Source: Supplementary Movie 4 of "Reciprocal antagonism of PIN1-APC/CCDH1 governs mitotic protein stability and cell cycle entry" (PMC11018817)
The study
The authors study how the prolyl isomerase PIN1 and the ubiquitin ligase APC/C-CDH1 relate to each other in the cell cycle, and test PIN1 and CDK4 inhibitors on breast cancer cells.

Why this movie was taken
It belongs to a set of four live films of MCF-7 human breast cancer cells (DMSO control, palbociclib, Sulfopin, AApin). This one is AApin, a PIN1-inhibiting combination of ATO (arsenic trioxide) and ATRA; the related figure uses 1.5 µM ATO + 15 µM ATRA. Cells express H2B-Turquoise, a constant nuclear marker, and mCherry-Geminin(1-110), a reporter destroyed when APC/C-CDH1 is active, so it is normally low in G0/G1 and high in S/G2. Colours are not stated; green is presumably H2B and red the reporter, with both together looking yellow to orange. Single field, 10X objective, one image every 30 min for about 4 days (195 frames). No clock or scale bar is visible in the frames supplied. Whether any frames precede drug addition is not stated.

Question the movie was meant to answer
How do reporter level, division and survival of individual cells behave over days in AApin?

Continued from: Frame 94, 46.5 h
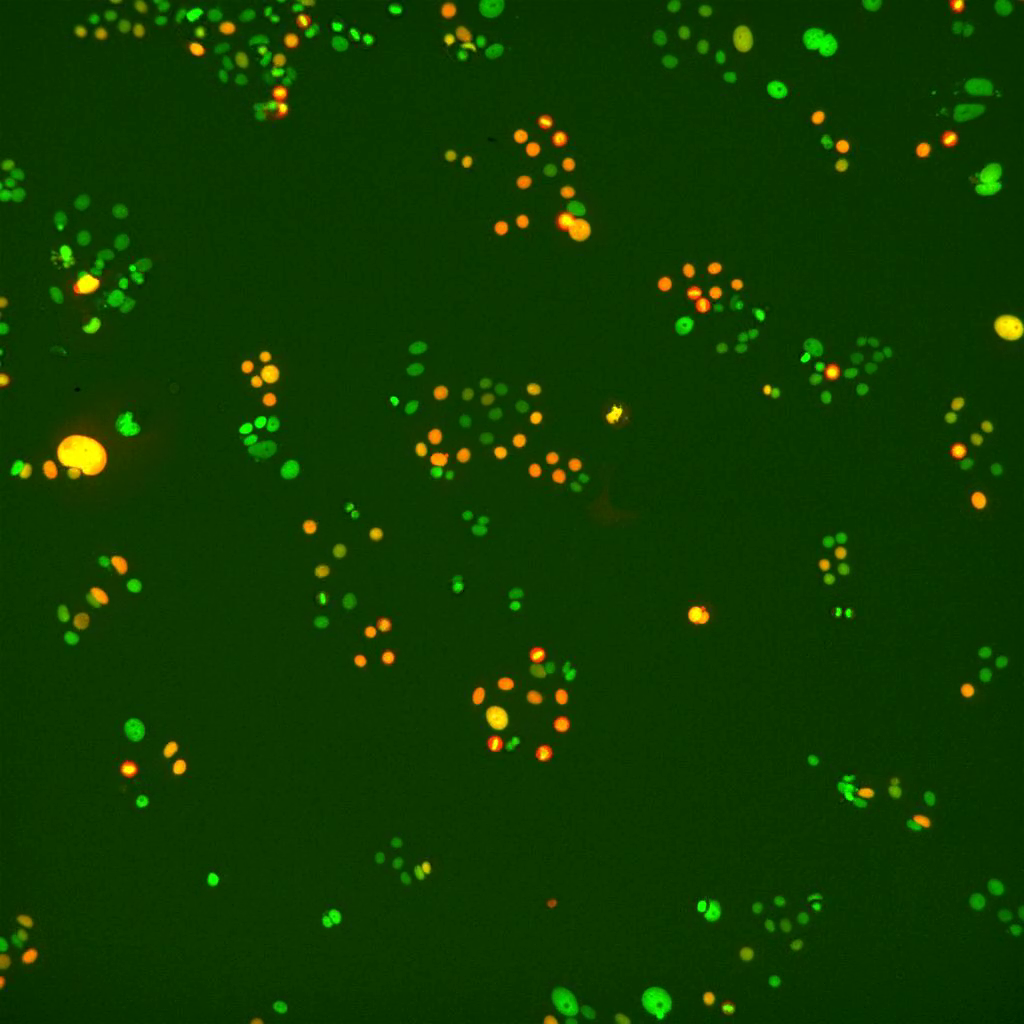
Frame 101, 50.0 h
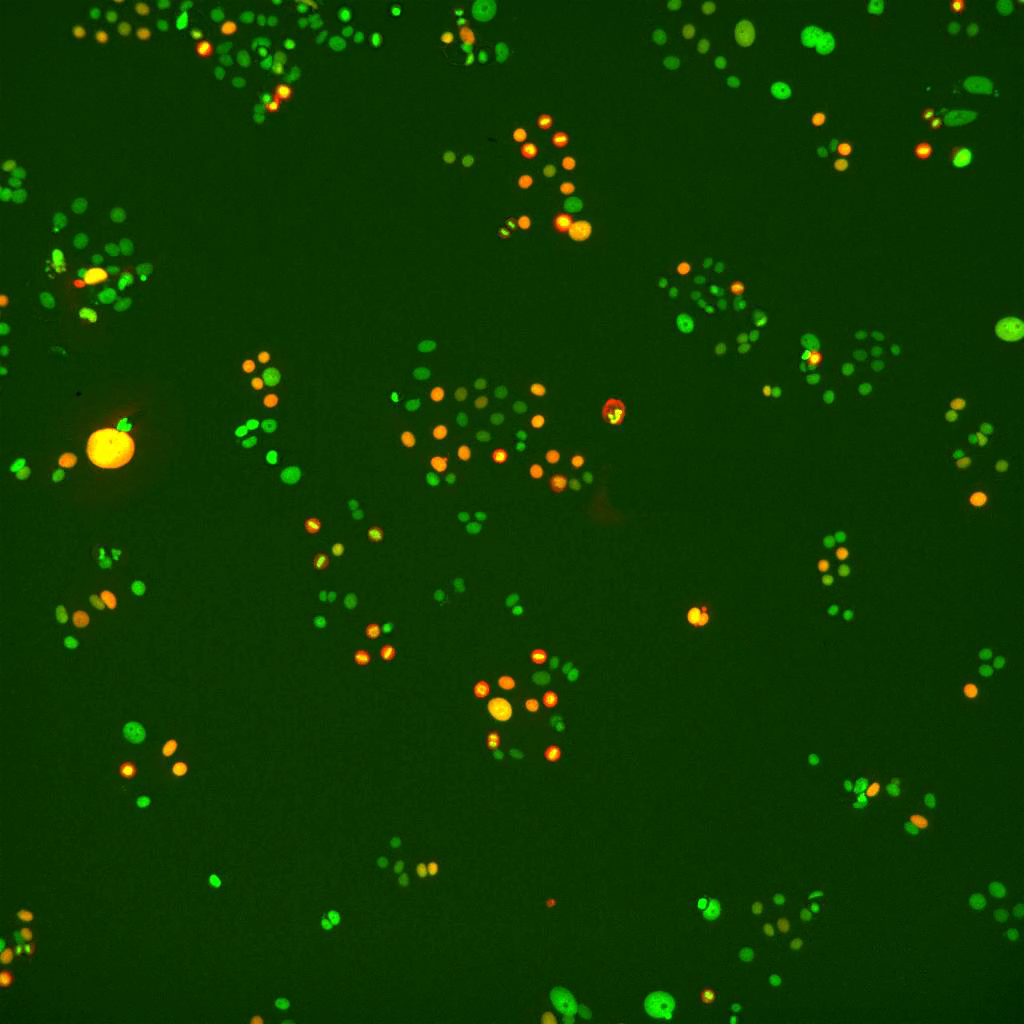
Mitosis is now crowded and uneven about 25 h after the probable addition. In the cluster right of upper centre, most Geminin-rich cells become small, reporter-poor sisters by 49-50 h, so APC/C still works on time there. Elsewhere it is held: the large upper-central cell has stayed Geminin-filled for about 14.5 h, the right-hand one for about 17 h, and two upper-central plates since about 44.5 h. Of the reporter-filled, rounded cells first detected at 35-45 h, about half stayed so for 4 h or more, against almost none in the DMSO film, so this delay belongs to the treatment; arsenic acting on spindles may explain it.

At the left, the descendant of the uneven exit at 26 h rounds by 48.5 h, then by 50 h leaves several scattered, reporter-free chromatin masses, probably a multipolar exit.

Large nuclei behave differently: one in the left-centre group fades smoothly over about 3 h, and another at the right edge is losing Geminin, both undivided. APC/C-CDH1 reactivation in G2 fits, but such skips also preceded the probable addition. Two other large, reporter-low nuclei abruptly compact around 48 h, in the left-centre group and at upper right, possibly early deaths.

The clumped cell right of centre again fills with reporter around irregular chromatin, favouring prolonged abnormal mitosis over death.

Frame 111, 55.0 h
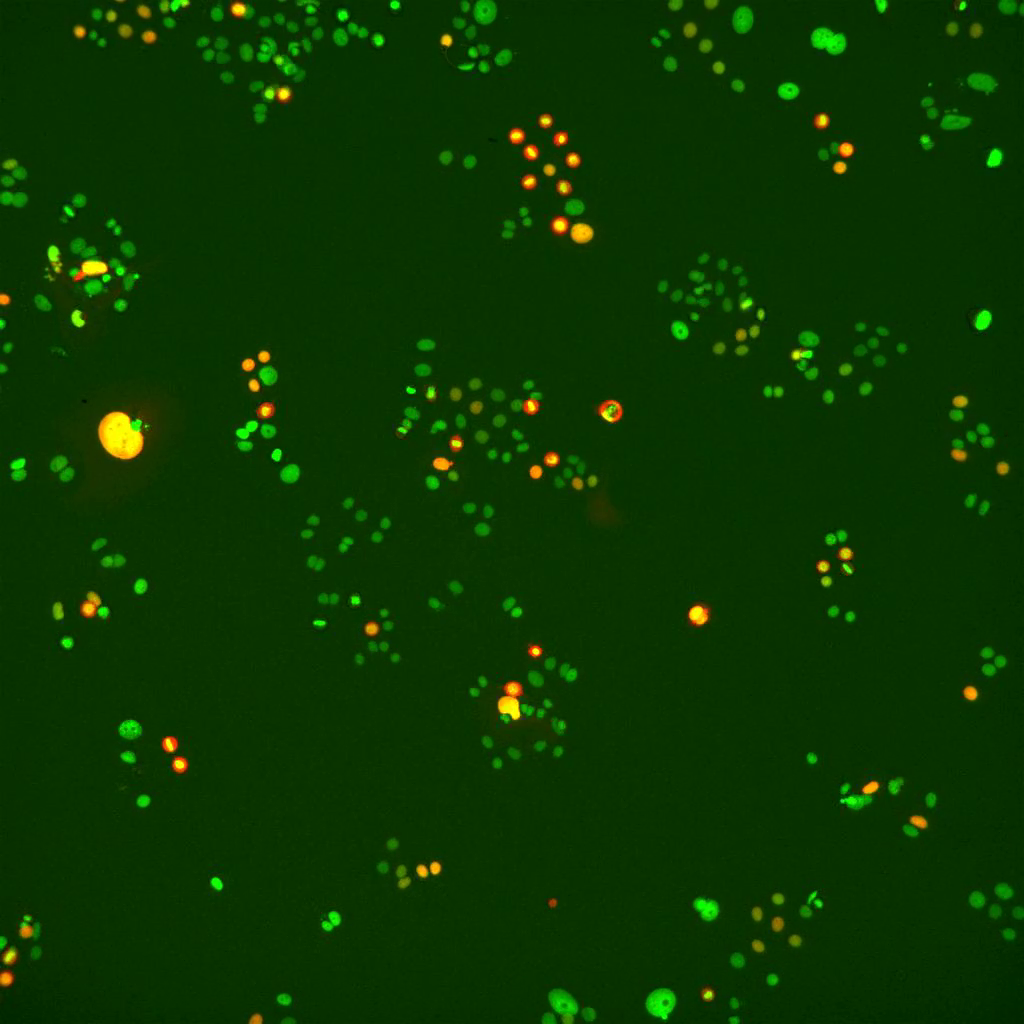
About 30 h after the probable addition, mitotic delay deepens in one colony while other cells still divide. In the upper-central group, about eight cells now hold Geminin around condensed chromatin. The large one has done so for about 19.5 h and two plates for over 10 h, so their APC/C is probably checkpoint-restrained. By contrast, the three plates left of centre divide by 51.5 h, and the lower-central ring yields many reporter-poor daughters, with one plate still held.

Some exits are abnormal. The right-hand cell, mitotic since 33 h, shrinks around 52-53 h to a small body still carrying reporter, probably death in mitosis. The scattered chromatin at the left has settled into about three nuclei, supporting multipolar division. The delayed lower-left cell loses Geminin around 53 h but leaves one obvious nucleus, suggesting failed division. Two reporter-poor cells stay condensed from about 52 h, so delay is not limited to strong reporters.

The large lower-central nucleus becomes lobed, possibly by deformation or rupture. The right-edge nucleus I suggested had skipped mitosis finishes losing reporter by about 52.5 h, then abruptly compacts by 55 h, so death is likelier than a reporter-poor mitosis. Chromatin beside the giant fragments, probably a dying neighbour, while the giant keeps Geminin.

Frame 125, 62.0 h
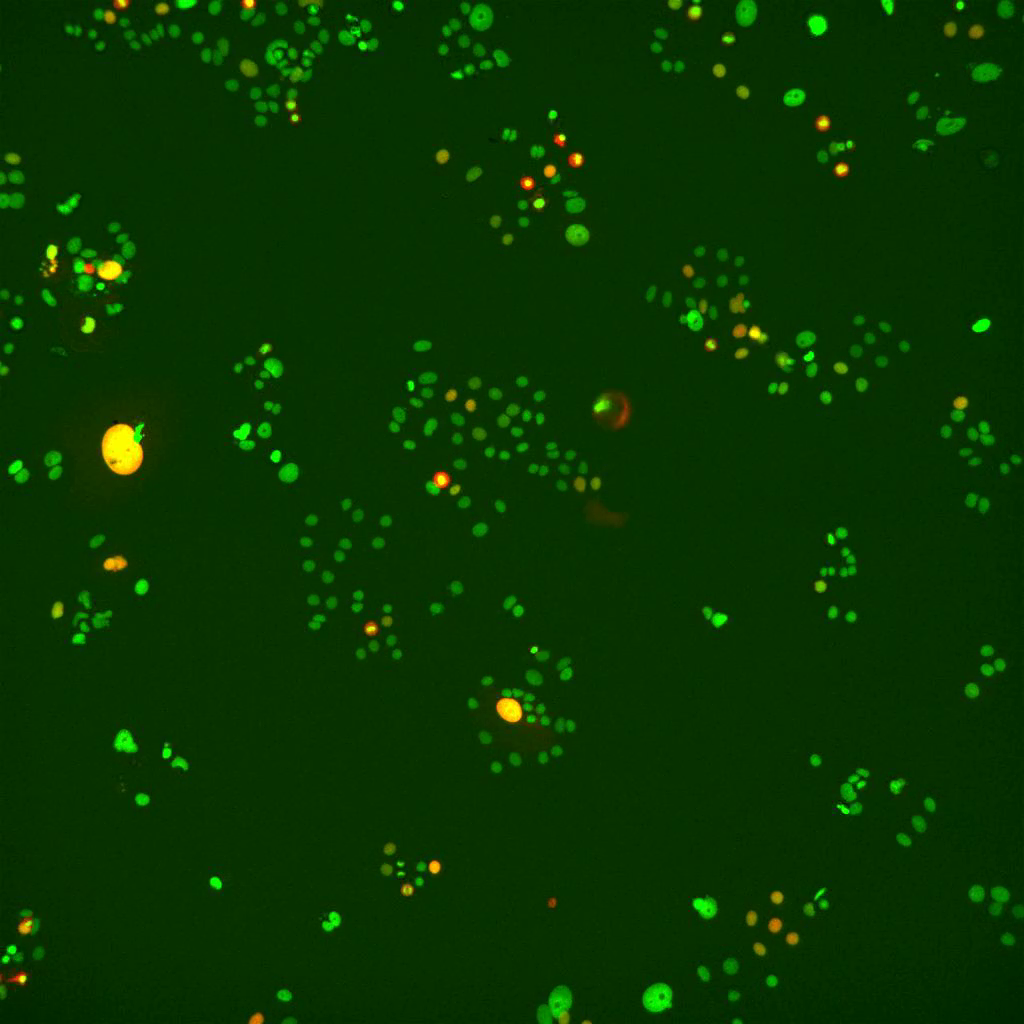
Held mitoses now resolve, often imperfectly, about 37 h after the probable addition. The upper-central colony stays largely Geminin-filled until about 57 h, then its cells leave one by one: some become close-set sister pairs or crescents, the large one loses reporter at 58 h after some 22 h without separating its chromatin, another pushes its chromatin out of a reporter-filled body, probably dying, and two remain mitotic. APC/C is therefore restrained rather than disabled. The two condensed, weakly reporting cells also divide by about 58.5 h, after some 5-6 h. The isolated binucleate cell right of centre rounds into one mitosis at 55.5 h and exits at 58 h as irregular lobes. Elsewhere, the two lower-left plates leave crescents or fragments, and the left cluster leaves scattered, irregular nuclei, suggesting missegregation or failed division.

Skipping continues: the large nucleus at the base of the upper-central colony fades over hours while staying whole, and an ordinary-sized one at the right edge also loses Geminin undivided. APC/C-CDH1 activation in G2 fits, as does p53-driven exit.

The clumped cell right of centre swells, its chromatin collapsing to one side, so death is now likely. The large lower-central nucleus becomes smooth and keeps Geminin, favouring deformation over the rupture I raised. Many cells are now reporter-low, but several at left and lower right gain Geminin, so general G1 arrest is unproven.

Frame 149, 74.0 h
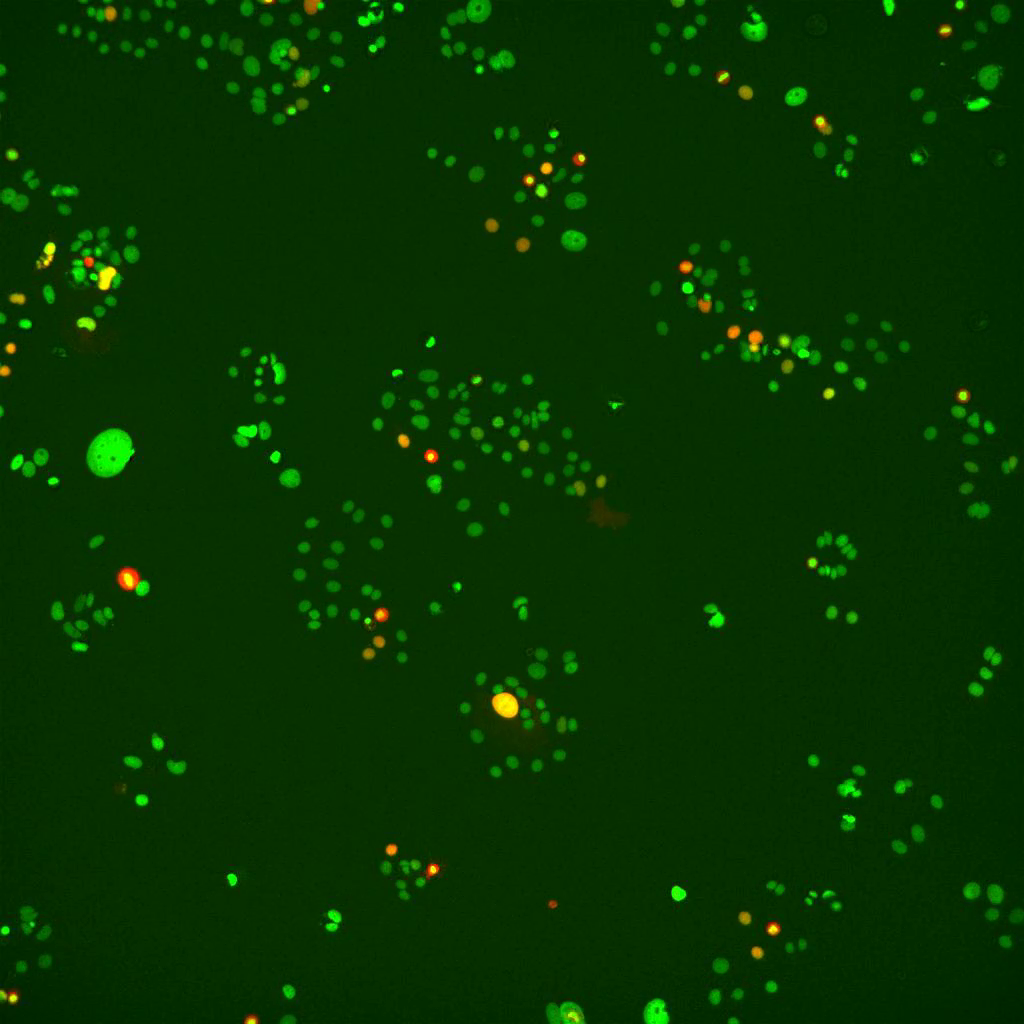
APC/C-CDH1 has probably switched on in the giant cell. Its nucleus loses Geminin between about 66 and 70 h and stays whole, with H2B retained and no rounding or condensation, about 41-45 h after the probable addition. This is a clear G2 exit without mitosis, but a giant nucleus in the DMSO film did the same at about 36-38 h, so neither PIN1 loss nor arsenic is needed to explain it. The large lower-central nucleus keeps its reporter.

Across the population, G1 now looks prolonged. Most central and lower-central nuclei remain reporter-low throughout these 12 h, and nuclear number has levelled off near 400, with about one in six reporter-positive. Over the same hours the DMSO population keeps growing and stays about 40% positive although more crowded, so neither crowding nor fading explains this. The block is incomplete: two nuclei below the upper-central group and several to its right gain reporter, lower-right cells divide, and the lobed cell below the giant enters mitosis by 74 h.

Two upper-central cells apparently remain mitotic throughout, as does a central cell condensed since 61 h, now visibly shrunken and perhaps dying. An upper-right cell loses its reporter by about 70 h without clean division. The clumped cell right of centre collapses to a remnant, and the compacted right-edge nucleus disappears by about 64.5 h, supporting death of both.

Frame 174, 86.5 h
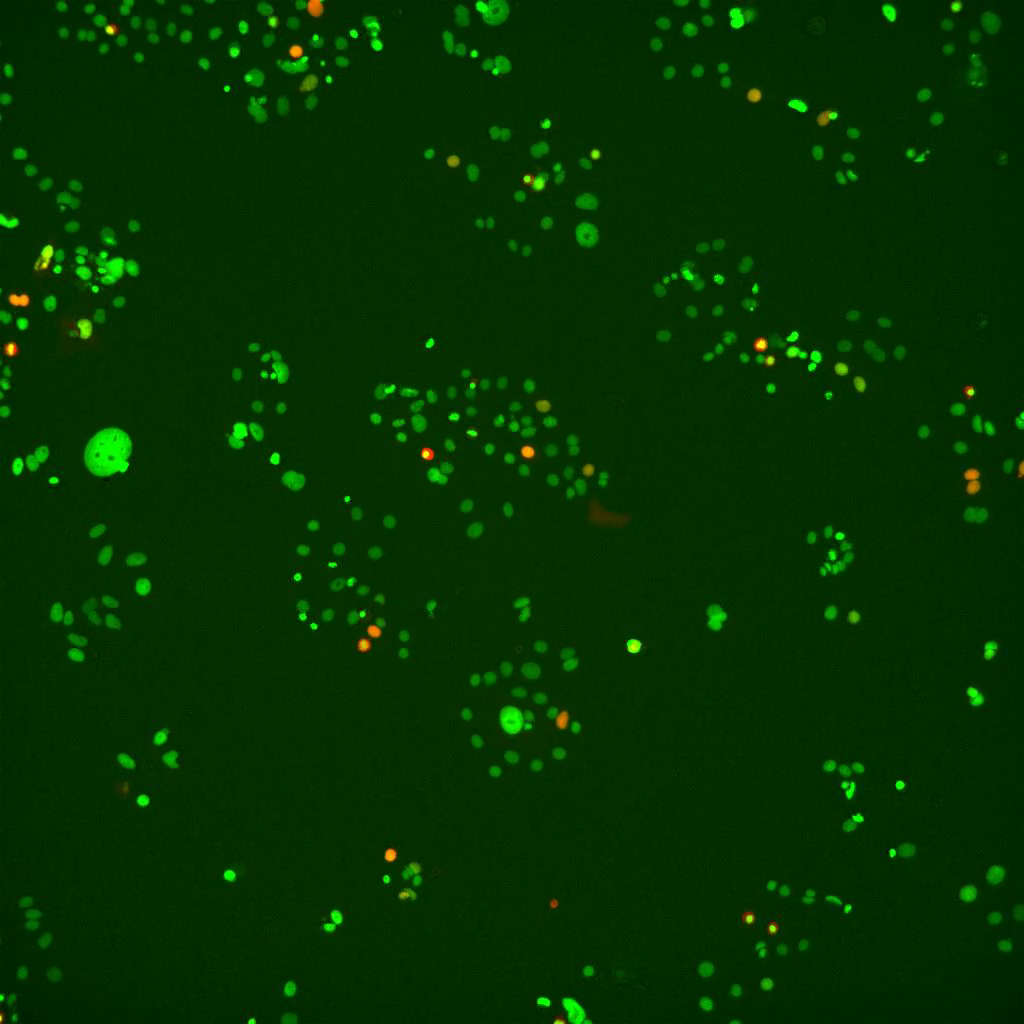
Some reporter-low cells now appear to be dying. In the lower group left of centre, nuclei begin shrinking to small, intense H2B bodies from about 77 h, and about six have done so by now. They stay compact for hours rather than resolving into sisters, favouring apoptosis over mitosis in weak reporters. Similar bodies appear at the lower right. This is over 50 h after the probable addition; arsenic toxicity is as plausible as PIN1 loss.

The large lower-central nucleus loses Geminin between about 74 and 78 h, intact and without condensing. Having faded near 24 h and then regained reporter, it has now probably completed an endocycle, with APC/C-CDH1 switching on again without mitosis. Because it started before the probable addition, the drug need not be the cause.

Cycling persists at a low rate. The cell below the giant divides by 76 h, both nuclei beneath the upper-central group become sister pairs by about 82.5 h, and a central nucleus that accumulated Geminin from about 72 h forms a plate and divides by 86 h. A right-edge pair gains Geminin. Beside that dividing cell, the one condensed since 61 h keeps its reporter after 25 h, but its body has shrunk to about half its projected area, so it may be dying rather than arrested.

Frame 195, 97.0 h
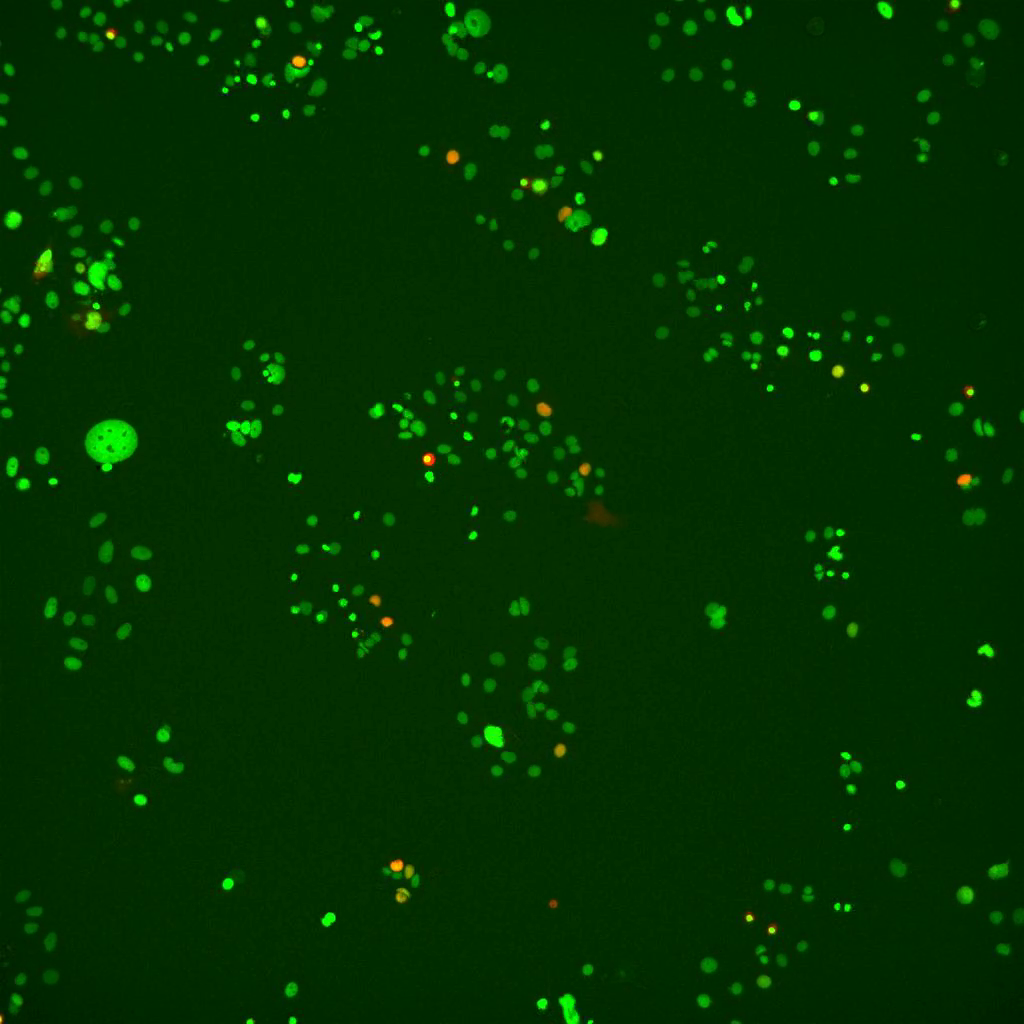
By about 72 h after the probable addition, death and low-reporter persistence outweigh division, but cycling has not stopped. Only about one nucleus in ten still carries clear reporter, against nearly 40% in the DMSO film at this time. More reporter-low nuclei collapse into small, intense H2B bodies in the lower group left of centre. Two ordinary nuclei above the lower-central colony compact in turn, by about 88.5 and 92 h, and a larger one to their left also compacts; they stay so for hours, favouring apoptosis over mitosis.

Meanwhile, the two Geminin-rich cells in that lower group round and lose reporter in turn, by about 91 and 95.5 h, but leave irregular crescents and overlapping fragments rather than clean sisters, suggesting missegregation, while two neighbours accumulate Geminin. In the lower-central colony another Geminin-rich cell divides by about 95.5 h. S-phase entry and APC/C-driven exit therefore survive in some cells. The shrunken central cell has stayed Geminin-filled since 61 h, about 36 h, and is probably dead or dying.

The large lower-central nucleus condenses into a bright bar at 95 h, then an irregular mass. Geminin-poor mitosis is possible, but nuclear collapse seems likelier. The giant stays intact without regaining Geminin, consistent with sustained APC/C-CDH1 activity. Arsenic toxicity and PIN1 loss remain inseparable here.

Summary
APC/C-CDH1 normally destroys Geminin through G1; CDK activity then switches the ligase off, and the reporter builds up until mitotic exit. These MCF-7 cells ran that cycle almost unhindered for the first day (0-24.5 h), nuclei rising from about 140 to 260 exactly as in the DMSO film. At 25 h the field and background jumped and loose cells detached, at the same frame in the DMSO and Sulfopin films: a shared step, most simply compound addition, though unconfirmed. S-phase entry and mitosis continued, but from about 33-36 h some cells held Geminin around condensed chromatin for hours. By 50-55 h mitoses were crowded; by 62 h many had exited, some with scattered or undivided chromatin, which suggests checkpoint delay and missegregation. From 62-74 h, most nuclei stayed Geminin-poor, divisions became rare and numbers levelled near 400, as expected of prolonged G1 with APC/C-CDH1 active. The giant nucleus lost Geminin undivided at 66-70 h. From about 77 h, many reporter-low nuclei shrank into intense bodies, probably dying, while a few cells still cycled to 97 h.

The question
The movie answers partly. Individual cells follow different routes: Geminin rises and falls with division, fades without division, persists through delayed mitosis, or stays low. Early division is vigorous (0-29 h), mitosis is uneven and delayed at about 33-62 h, and reporter-low persistence and probable death dominate by 74-97 h, with residual cycling. The DMSO population grows to roughly 1,500 nuclei and stays near 40% reporter-positive, while AApin ends near 370 and 10%, so crowding, bleaching and medium ageing do not explain the arrest. Sulfopin, a different PIN1 inhibitor, also ends with stalled numbers and about 15% positive. That is compatible with PIN1 inhibition favouring APC/C-CDH1, but does not show it: p53 responses, arsenic toxicity and ATRA's other actions remain. The inferred addition time, weak reporters and lack of a death marker limit timing and counts. Compare 29, 50 and 97 h.

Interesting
First, mitotic delay precedes the reporter-low state. About half of the reporter-filled, rounded cells first detected at 35-45 h stay so for at least 4 h, against almost none in DMSO and few in Sulfopin; some last 20 h or more. Delay therefore looks specific to AApin rather than general to PIN1 inhibition, and arsenic can arrest mitosis through microtubules (PMC5492438). Later G1 persistence could partly follow faulty mitosis. Elsewhere MCF7 were among arsenic-resistant lines made sensitive by the importer AQP9, which ATRA induced in another breast line (PMC6085299), so slow uptake may explain the lag. Test ATO and ATRA separately with tubulin imaging, checkpoint inhibition and a PIN1 rescue.

Second, very large nuclei can lose Geminin undivided. The giant does so at 66-70 h; the lower-central nucleus fades near 24 h, regains reporter and fades again at 74-78 h, suggesting an endocycle. Skips also occur before 25 h, and a DMSO giant does the same, so they can be spontaneous. Re-replication is inferred. Measure DNA content and EdU, with CDH1 or p53 depletion, and compare skip rates with DMSO.

Third, nuclei collapse mainly while reporter-low, mostly after 77 h, though a few large ones compact at 48-55 h, two after skipping mitosis. Death may follow G1, a skip or a faulty mitosis, but most cells are reporter-low anyway, so selectivity is uncertain. Track lineages with a caspase reporter, and compare death rates by reporter state and mitotic history.

